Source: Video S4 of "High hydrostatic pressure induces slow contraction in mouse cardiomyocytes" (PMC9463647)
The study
The authors isolate live ventricular cardiomyocytes enzymatically from hearts of adult male C57BL/6J mice, place them in a pressure chamber on an inverted microscope, and examine cell shape, sarcomere length and intracellular calcium at ambient pressure (0.1 MPa) and at 5, 10 or 20 MPa.

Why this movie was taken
It is part of the basic description of cell morphology at different pressures, here 20 MPa, in normal Tyrode solution at room temperature (23–25°C). Single-panel bright-field imaging, 40× objective, no fluorescent marker; the striped pattern in cardiomyocytes is the sarcomere pattern. Recorded at 1 frame per second; the printed clock (min:s) runs from 00:00 to 03:00. The exact moment when pressure is applied is not stated. Scale bar 20 µm.

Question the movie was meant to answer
Does the length, width or general appearance of a live cardiomyocyte change under this pressure, and if so, with what time course?

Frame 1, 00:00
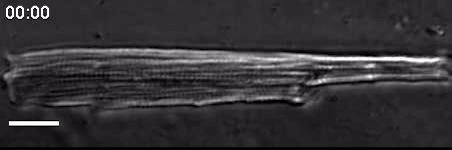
This is a single living ventricular cardiomyocyte, freed from its neighbours by enzyme and lying relaxed at full length. It is packed with parallel myofibrils, each a chain of sarcomeres in which myosin pulls on actin; mitochondria fill the rows between them. Normally an action potential lets in calcium, the sarcoplasmic reticulum releases more, calcium binds troponin and myosin attaches, then calcium is pumped away and titin helps restore length.

The cell is about 175 µm long and 22 µm wide, narrowing abruptly to an arm about 9 µm wide. The step and the ragged blunt end are probably former intercalated-disc junctions, where it fitted against neighbouring cells. Fine cross-striations run across lengthwise myofibril bundles, and the edges are straight and free of blebs. A cell overloaded with calcium or short of ATP would typically be shortened or rounded, so this one looks intact and at rest, although bright-field reports neither calcium nor membrane potential.

The experiment asks whether pressure, probably 20 MPa, alters this resting balance. Water barely compresses at that pressure, so substantial shortening would point to active force from cross-bridges, through raised calcium or a direct effect on the actomyosin, rather than squeezing. Whether pressure is already applied here is unknown.

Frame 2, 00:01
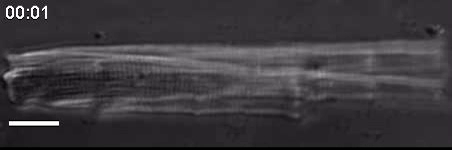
The cardiomyocyte probably meets the pressure step in this second, but its sarcomeres do not yet respond. Focus and background change abruptly, as they do within the first two seconds of this study's other recordings under pressure and not in its ambient-pressure one, so pressure has probably deformed the chamber window. The striations in the broad part stay about 1.93 µm apart, and the step and the cross-band in the arm keep their positions along the cell to within about 1 µm. The myofibrils have therefore probably not entered a lasting contraction, although a brief twitch could still fall between frames.

The arm seems to more than double in width, but this is mostly focus loss, since its sharp borders split into faint parallel bands. Real swelling that large would need a great deal of water to cross the membrane within a second, with no change in length. Blur increases toward the arm, so the arm may also be tilted relative to the glass. Width is unreliable for now.

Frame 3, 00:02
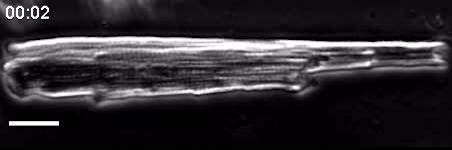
The cardiomyocyte has probably just begun to shorten, within a second or so of the likely pressure step. The striations in its broad part now average about 1.90 µm, against 1.93 µm a second earlier, so each sarcomere has lost roughly 30 nm. That is small, but it appears in several parts of the cell. The ends, the step and the cross-band keep their positions to within about 1 µm, so whole-cell length, still about 175 µm, does not yet show it clearly; the change of focus also makes the tip hard to place. An early rise in cross-bridge force would shorten the sarcomeres in this way, and one more frame is needed to be sure.

The arm is back to roughly 10 µm wide with sharp borders. A cell could hardly gain and lose that much water within two seconds, so the widening at 00:01 was focus loss rather than swelling. Striations and lengthwise myofibril bundles persist, and the membrane forms no blebs.

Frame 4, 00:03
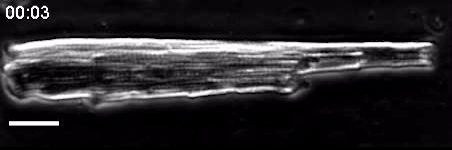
The cardiomyocyte is clearly shortening, most likely because myosin heads are pulling on actin. Within one second it goes from about 176 to 171 µm, roughly 3%, and its sarcomeres go from about 1.90 to 1.84 µm. Debris beside the cell stays put, so this is neither stage drift nor a change in magnification.

The broad end holds its place, probably by sticking to the glass, and points farther along move in proportion to their distance from it: about 1 µm at the first notch, 3.5 µm at the step, nearly 5 µm at the arm's cross-band and about 5 µm at its tip. The arm therefore shortens by much the same fraction as the broad part, and sarcomeres throughout the cell share the contraction. A local calcium wave would more likely bunch one region.

At 20 MPa, water would shrink only about 0.3% in each linear dimension, so passive squeezing is too small. The broad part also widens slightly, by about 0.4 µm, as a contracting cell of constant volume should. One frame cannot separate a spontaneous twitch from the start of sustained contraction, or raised calcium from a direct pressure effect on actomyosin.

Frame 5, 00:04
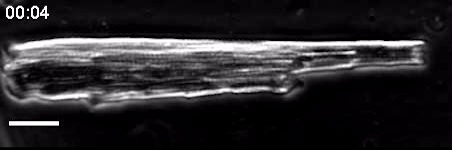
The cardiomyocyte keeps shortening, which points to sustained cross-bridge activity rather than one twitch. Length falls from about 171 to 168 µm, bringing the total loss to roughly 5%, and the sarcomeres of the broad part now average about 1.79 µm, some 0.14 µm below rest. A single twitch in a mouse cell would normally be over within a second, although two separate twitches caught by chance remain possible.

The step moves about 2 µm and the tip about 3.3 µm toward the still-anchored broad end. The arm itself therefore shortens by about 1.5 µm, 2 to 3%, at least as large a fraction as the broad part. The loss this second is smaller than the last 5 µm; compressed filaments and titin may be resisting, or activation may be levelling off, but two intervals are too few to tell.

The broad part is now roughly 0.7 µm wider than at 00:02, which fits contraction at nearly constant volume. The edges stay straight and free of blebs, unlike the bunching of severe contracture. Whether calcium has risen or pressure acts directly on actomyosin is still open.

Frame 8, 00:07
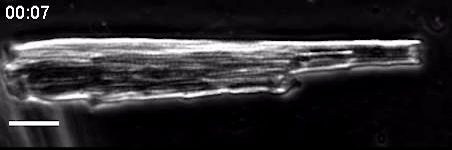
The cardiomyocyte's contraction is slowing sharply but not reversing. Over these three seconds the arm's tip moves another 1.5 µm or so toward the broad end, roughly 0.5 µm per second against 5 and then 3 µm per second earlier. Total shortening is now near 6% of cell length. In the broad part, sarcomeres have gone from about 1.93 µm at rest to 1.77 µm, a loss of about 0.16 µm or 8%. Length held without visible re-extension argues against a twitch followed by relaxation. More likely, a steady fraction of myosin heads stays active, pulling against compressed titin and adhesion to the glass; raised calcium or a direct pressure effect on actomyosin would both fit.

The step and the arm's cross-band move a little over 1 µm, while internal landmarks near the broad end stay fixed, so that anchor holds. The outline of that end changes, but out-of-focus streaks sweep across it, so I would not read this as blebbing or local contracture. Elsewhere the edges stay straight and the myofibrils parallel.

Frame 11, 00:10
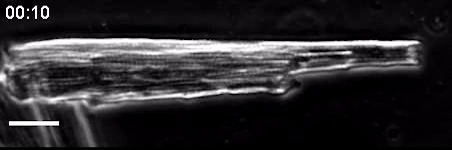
The cardiomyocyte has finished its fast contraction and holds its shortened length, with at most a slow creep. Through these three seconds the step, the cross-band and the notch move hardly at all and the tip draws in by only about 0.5 µm; the sarcomeres stay near 1.77 µm. There is no relaxation. The hold also makes two chance twitches unlikely, because a mouse cell would normally relax from each within a second.

Sarcomere force now probably almost balances the restoring push of compressed titin and the cell's grip on the glass. Active myosin heads need not be static: they can keep cycling on ATP while length stays nearly constant. A modest, steady rise in calcium or a direct pressure effect on actomyosin would both fit. ATP-depleted rigor is less likely, as it usually progresses to much stronger shortening.

Myofibrils stay parallel, without bunching or obvious blebs along the clear edges. Out-of-focus strands drifting across the broad end still obscure its outline, so its apparent reshaping is not reliable.

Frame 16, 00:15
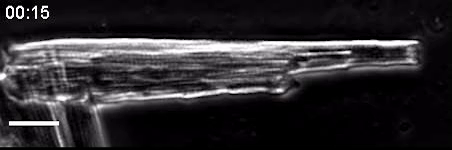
The cardiomyocyte keeps its shortened length with no sign of relaxation. The arm's tip draws in by only about 0.3 µm in five seconds, and the step and the arm's cross-band stay put to within a similar distance, so cross-bridge force probably still nearly balances compressed titin and adhesion. This bright-field movie cannot report calcium. However, other cells recorded in this study at 20 MPa kept a constant calcium signal, which favours a direct pressure effect on actomyosin over a calcium rise. In skeletal fibres, pressure leaves resting force almost unchanged but strengthens submaximal contractions (PMC10003533), so a little cross-bridge activity at rest may be needed for it to act on.

The out-of-focus strands now look like the borders of a second elongated cell, probably another cardiomyocyte: they enclose a body about 17 µm wide with fine lengthwise lines. It shifts about 7 µm toward the arm, fastest around 00:11–00:13 and then slowing, and sharpens as it comes, so it is probably settling onto the first cell or carried by flow.

Where it crosses the broad end, lines from both cells superimpose, so the new transverse bands there are probably overlap, not contraction bands. The broad end stays in place while this neighbour slides past, which favours attachment to the glass over a firm hold by that cell.

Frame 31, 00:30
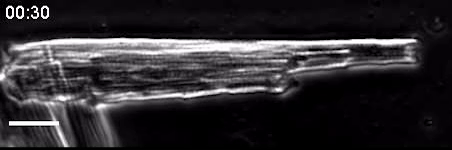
The cardiomyocyte is still in its sustained contraction and creeps slightly further rather than relaxing. Over fifteen seconds the tip and the arm's cross-band draw in by roughly 0.5 µm and the step by less, while the sarcomeres go from about 1.765 to 1.757 µm. Each change alone is barely above measurement error, but they agree in direction. Cycling cross-bridges opposed by titin and adhesion would give such a slow approach to balance. The readable myofibrils stay parallel, without the bunching that would suggest overload or loss of ATP.

The neighbouring cell stays almost still until 00:29, then within one second swings its free part about 2 µm or more toward the arm, most in the part away from the crossing. Its lines in the overlap tilt the other way, so it pivots about the crossing. So sudden a movement could be a twitch of that cell or a push from the bath. The tilting lines strengthen the view that they belong to the neighbour and are not contraction bands in the first cell.

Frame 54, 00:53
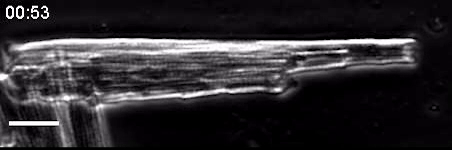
The cardiomyocyte holds its contraction for more than 40 seconds and keeps creeping shorter. Since 00:30 the tip has drawn in by about 0.9 µm, the cross-band by about 0.7 µm and the step by about 0.3 µm, while debris beside the cell has not moved along it; the sarcomeres now average about 1.75 µm. The creep is graded from the anchored broad end to the tip, as extra shortening spread along the myofibrils should be. It is slow, about 0.04 µm per second at the tip, so sustained cross-bridge activity probably outweighs titin and adhesion only slightly, or adhesion is yielding. Calcium overload or ATP loss would be expected to drive faster shortening and disrupt the parallel myofibrils.

The neighbouring cell swings back almost entirely within one second, by 00:31, then hardly moves. It does not return exactly: it settles about 1–2 µm nearer the arm than before the swing, with its lines in the overlap more upright. Such a one-second excursion fits a brief twitch better than slow drift, although a flow pulse is not excluded. Small rounded outlines beside the overlap appear with this change and do not grow afterwards, making superimposed cell borders likelier than expanding blebs.

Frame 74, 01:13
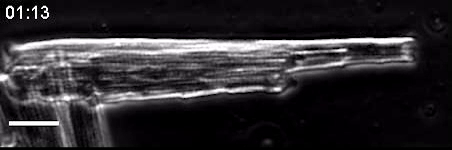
The cardiomyocyte remains in the same sustained contraction, with no relaxation and a continuing slow creep. Over these twenty seconds the arm's tip, its cross-band and the step draw toward the broad end by only about 0.3–0.4 µm, but since 00:07 the tip has come in by about 2.5 µm and the sarcomeres have gone from 1.77 to about 1.74 µm. The shortened state has now lasted over a minute. If cycling cross-bridges maintain it, the mitochondria are probably covering their ATP use, because the readable myofibrils remain parallel and unbunched. The smooth course also argues against repeated calcium waves, which would usually make the cell shorten and lengthen rhythmically, although events briefer than a second could be missed. It cannot by itself distinguish slightly raised calcium from pressure acting directly on actomyosin.

The neighbouring cell also stays still, while small particles drift in the bath, so both cells are probably held against weak flow. The rounded outlines beside their overlap have not enlarged, further weakening a blebbing interpretation.

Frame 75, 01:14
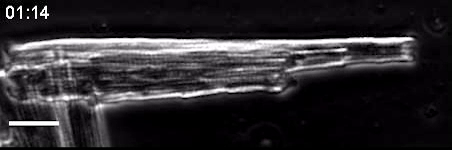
The cardiomyocyte holds its sustained contraction through this second. The step, the arm's cross-band and the tip do not measurably move, so cross-bridge force along most of the myofibrils has probably not changed.

Activity is confined to the crossing with the neighbouring cell. The neighbour's free part and its lines in the overlap shift by roughly 0.5 µm away from the arm. At the same time, the outline around the first cell's broad end becomes blunter, and a bright point there moves about 1 µm sideways. A local contraction of the broad end should drag nearby myofibrils lengthwise, but the notch beside the overlap stays put. More likely, the neighbour shifted slightly, through flow or a small contraction of its own, and altered how the two borders superimpose. A focus change or a small membrane bulge could also reshape this outline, so I am less confident in excluding blebbing here. One second cannot show whether the change will persist.

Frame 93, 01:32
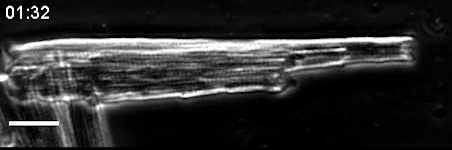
The cardiomyocyte stays in its sustained contraction, now for nearly a minute and a half, and shows no recovery. Over these eighteen seconds the tip draws in by about 0.4 µm and the step by about 0.2 µm, so the slow creep is still present but is becoming hard to measure. Cross-bridge force and the opposing load are probably close to balance, without progress toward contracture.

The neighbouring cell swings its free part back about 0.8 µm toward the arm within one second, by 01:15, exactly undoing the shift of the second before. The outline over the broad end, the oblique line in the overlap and the bright point beside that end also return, and by 01:17 the crossing looks as it did at 01:13. An excursion that lasts about a second and then reverses fully fits a small twitch of the neighbour, which would shift the overlap and let it fall back. It argues against a membrane bulge in the first cell, which would be expected to persist or enlarge. A brief pulse of flow remains possible.

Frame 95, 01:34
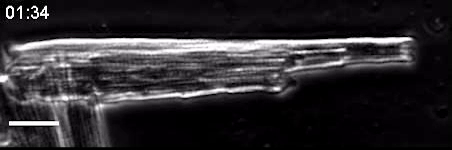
The neighbouring cell probably twitched. At 01:33 its end, overlying the broad end of the first cardiomyocyte, draws back about 2–3 µm along its own long axis; by 01:34 it has nearly returned. Its transverse lines in the overlap move the same way by about 1–2 µm, and its free part shifts about 1.5 µm away from the arm and only partly recovers. Shortening graded toward the end, then quick re-extension, fits a transient calcium release followed by reuptake better than flow. It also makes a twitch likelier at 01:14, where I favoured overlap or flow. One frame cannot establish the full time course.

The first cardiomyocyte stays sharply focused, with its step, notch and tip unmoved, so this is neither a stage jolt nor a whole-field focus change. It probably did not share the twitch, suggesting spontaneous activity in the neighbour rather than a common stimulus. Its own sustained contraction continues unchanged.

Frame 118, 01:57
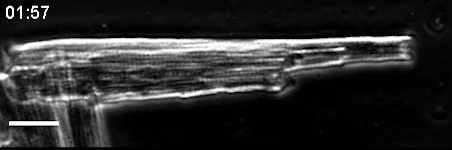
The cardiomyocyte's sustained contraction is essentially unchanged, now approaching two minutes. The step, the arm's cross-band and the tip keep their positions along the cell to within about 0.5 µm. The arm drifts sideways by only about 0.3 µm, too little to suggest bending or a change in force. Cross-bridge force and the opposing load therefore probably remain in balance, with neither relaxation nor the bunching of contracture. The neighbour's twitch at 01:33 has left no lasting change in this cell's length, as expected if the two are not electrically coupled.

The only remodelling is at the crossing. Within about eight seconds of the twitch, the oblique line across the overlap fades and the outline over the broad end becomes rounder, then holds steady. The neighbour's free part barely moves, so its end has probably settled into a slightly different overlap; a small stable membrane bulge is still possible. I see no second twitch, though a brief one could be missed, so rhythmic activity in the neighbour is not established.

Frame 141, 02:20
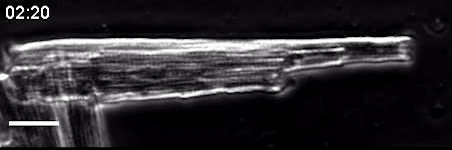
The cardiomyocyte's sustained contraction continues without relaxation, more than two minutes after its fast phase ended. The tip moves in by only about 0.4 µm in these 23 seconds and the step by 0.1–0.2 µm, but this adds to a creep that has brought the tip in by nearly 4 µm since 00:07 and the sarcomeres from about 1.77 to 1.735 µm. The response so far is therefore a fast shortening over several seconds, then a slow, decelerating one, with no sign that the cell is adapting back toward its resting length. If cycling cross-bridges carry this force, ATP supply is probably still adequate, because the myofibrils remain parallel and unbunched. Length alone still cannot separate slightly raised calcium from a direct pressure effect on actomyosin.

The neighbouring cell stays still, with no second twitch apparent, although a brief one could be missed. The rounded outline and transverse lines at the crossing also persist without growing, which argues against an expanding bleb and fits two superimposed cells at rest relative to each other.

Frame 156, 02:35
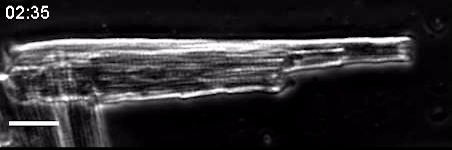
The cardiomyocyte did not visibly change over these fifteen seconds. The tip, the arm's cross-band and the step stay put to within measurement error, and the arm's width holds as well. Any net change in average sarcomere length is therefore too small to detect, and nothing suggests slow water gain or loss. The myofibrils remain parallel, with no local bunching.

So long a hold fits steady cross-bridge activity against titin and adhesion, but constant length does not by itself prove that force is still being generated. The cell could partly have stuck to the glass at its shorter length, with titin's restoring push too weak to free it. Distinguishing these would need a calcium signal, a myosin inhibitor or a pressure release.

The neighbouring cell is also still, with no twitch apparent, and the outline at the crossing does not grow, so neither spontaneous activity nor progressive blebbing is evident.

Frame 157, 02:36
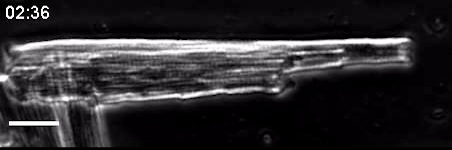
The cardiomyocyte's arm is nudged sideways in this second, while the cell keeps its shortened length. The cross-band, the step and the tip do not measurably move along the cell, so average sarcomere length has probably not changed. The sideways shift is about 0.4–0.5 µm at the tip, 0.3–0.4 µm at the step and only about 0.1 µm near the crossing, while debris stuck beside the cell does not move at all. The cell therefore pivots slightly about its anchored broad end, rather than being carried by the stage or chamber. Something outside must have pushed it, perhaps the bath or a slight movement of the neighbour lying across its broad end; a contraction of its own should have changed the spacing of landmarks along it.

The arm's two borders move together and its parallel internal lines persist, so there is no sign of water gain or bunched myofibrils. The neighbouring cell shows only slight changes at the crossing and no clear twitch yet. As before, unchanged length fits continued cross-bridge force but cannot prove it.

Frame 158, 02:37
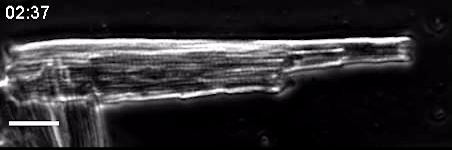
The neighbouring cell probably twitches again, while the first cardiomyocyte keeps its shortened length. The neighbour's end, lying over the first cell's broad end, draws back about 2 µm along its own axis, its free part shifts about 1–1.5 µm away from the arm, and its lines in the overlap shift the same way. The steep oblique outline becomes a longer, shallower curve. The whole crossing takes on almost exactly the form it had at 01:33, as expected if the same cell shortens in the same way, through another brief calcium release. Pivoting under flow would be less likely to reproduce that form, and small particles in the bath show no common surge. Whether it relaxes as quickly as before cannot be told from this frame.

The first cell's step, cross-band and tip stay put lengthwise, so its sarcomeres did not visibly respond. Its arm swings back sideways by about 0.4 µm, undoing the nudge of the second before. The altered outline at the broad end follows the neighbour's movement, so overlap explains it better than a membrane bulge.

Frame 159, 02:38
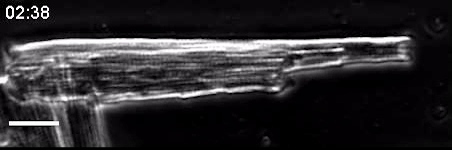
The neighbouring cell re-extends within a second, which makes a second twitch the likeliest reading of its movement at 02:37. Its end and its lines in the overlap return most of the way, and its free part recovers about 0.7–1 µm toward the arm, leaving a small offset. The same incomplete recovery within one second followed the event at 01:33. Calcium released in a brief burst and pumped back into the sarcoplasmic reticulum would relax the sarcomeres at about this speed. Bath particles also move by about 1 µm, but they drift like this continually and in different directions, so a pulse of flow is less likely.

The first cardiomyocyte did not visibly respond: its tip, cross-band and step hold their places along the cell, leaving the sustained shortening unchanged. The two cells are therefore probably not electrically coupled, even though they touch. At the broad end the shallow curved outline breaks up and most of the earlier pattern reappears, without an outward bulge, so a changed overlap explains it better than a growing bleb.

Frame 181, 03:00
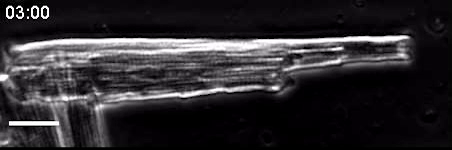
The cardiomyocyte ends the recording still shortened, with no relaxation. Over these 22 seconds the tip and the step draw in by only about 0.2–0.3 µm, so the slow creep has nearly stopped. The arm drifts about 0.5 µm sideways at constant width, so it shows no sign of swelling. Its myofibrils remain parallel and unbunched.

Across the movie, the cell lost about 8% of its length: about 6% between 00:02 and 00:07, then about 2% more by slow, decelerating creep. In its broad part, sarcomeres went from about 1.93 to 1.77 and finally 1.73 µm. Sustained cross-bridge activity against titin and adhesion remains the likeliest explanation. A direct pressure effect on actomyosin is favoured, because other cells in this study kept a constant calcium signal at 20 MPa. Without a pressure release, reversibility cannot be established.

The neighbouring cell stays still after 02:38, apart from small settling. The outline at the crossing changes little and does not expand, so progressive blebbing remains unlikely.

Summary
This isolated ventricular cardiomyocyte is a bundle of parallel myofibrils, whose sarcomeres shorten when myosin cross-bridges pull on actin; pumping calcium away and titin's restoring push normally return the length. The cell began relaxed at about 176 µm, with sarcomeres near 1.93 µm. An abrupt change of focus and background at 00:01–00:02 probably marks the pressure step, because the study's other pressure movies show it and the ambient one does not. From 00:02 to 00:07 the cell shortened by about 6%, its sarcomeres reaching 1.77 µm. The broad end stayed fixed, and the broad part and arm shortened by similar fractions.

A slow creep followed, slowing throughout: the tip came in by another 2–3 µm by 01:13 and about 1.5 µm more by 03:00. The cell ended near 162 µm with sarcomeres near 1.73 µm, an 8% loss of length. Sustained cross-bridge activity is the likeliest cause. The visible myofibrils stayed parallel, without contracture. A second cell, probably another cardiomyocyte, slid across the broad end by 00:15. It probably twitched at 01:33 and 02:37, and made smaller or different one-second movements at 00:30 and 01:14.

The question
The movie answers largely yes for length. The cardiomyocyte shortens: about 176 µm at 00:00, 166 at 00:07, 163 at 01:13 and 162 at 02:20 and 03:00. Most of the loss takes about five seconds, with slow creep and no recovery afterwards. The broad part widens by about 1 µm, or 4–5%, mostly by 00:04. The cell keeps its stepped rod shape and parallel myofibrils, without rounding or progressive blebbing, although overlap hides the broad end. Water's compressibility would account for only about 0.3% in length.

This movie alone cannot show that pressure caused the shortening, but the study's other movies support it. Sarcomere spacing stays near 1.85 µm at ambient pressure. It falls from 1.88 to 1.79 µm in a similar time course in what is probably the 10 MPa cell, and hardly changes at 20 MPa with the myosin inhibitor BDM. Neither movie includes a release of pressure, so reversibility is untested here.

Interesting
First, shortening had two phases, with a slow creep of about 4 µm at the tip after 00:07. The striations shortened by about 2% with it, so it is real sarcomere shortening and not only movement of the tip. Changing cross-bridge activity or gradual yielding of adhesion could cause it. Slowly rising calcium is less likely, because other cells in this study kept a constant calcium signal at 20 MPa. I am sure of the creep, unsure of its cause. Recording cells on non-adhesive glass, with and without a myosin inhibitor, would separate these.

Second, the widening of about 1 µm is what constant volume predicts: after 00:02 the sarcomeres lost about 9%, which should widen the cell by 4–5%. The cell therefore probably neither gained nor lost much water. Confidence is moderate, since thickness is unseen and the optics changed at the start. Confocal volume measurement under pressure would test it.

Third, the neighbour's end probably twitched at 01:33 and again at 02:37, in almost identical form, while the first cell kept its length. This suggests calcium release stayed excitable in one cell, without coupling to the other, even while the contraction of the first cell was held. Confidence is moderate, because each event spans one or two frames. Faster calcium imaging, with and without ryanodine-receptor block, would test it.

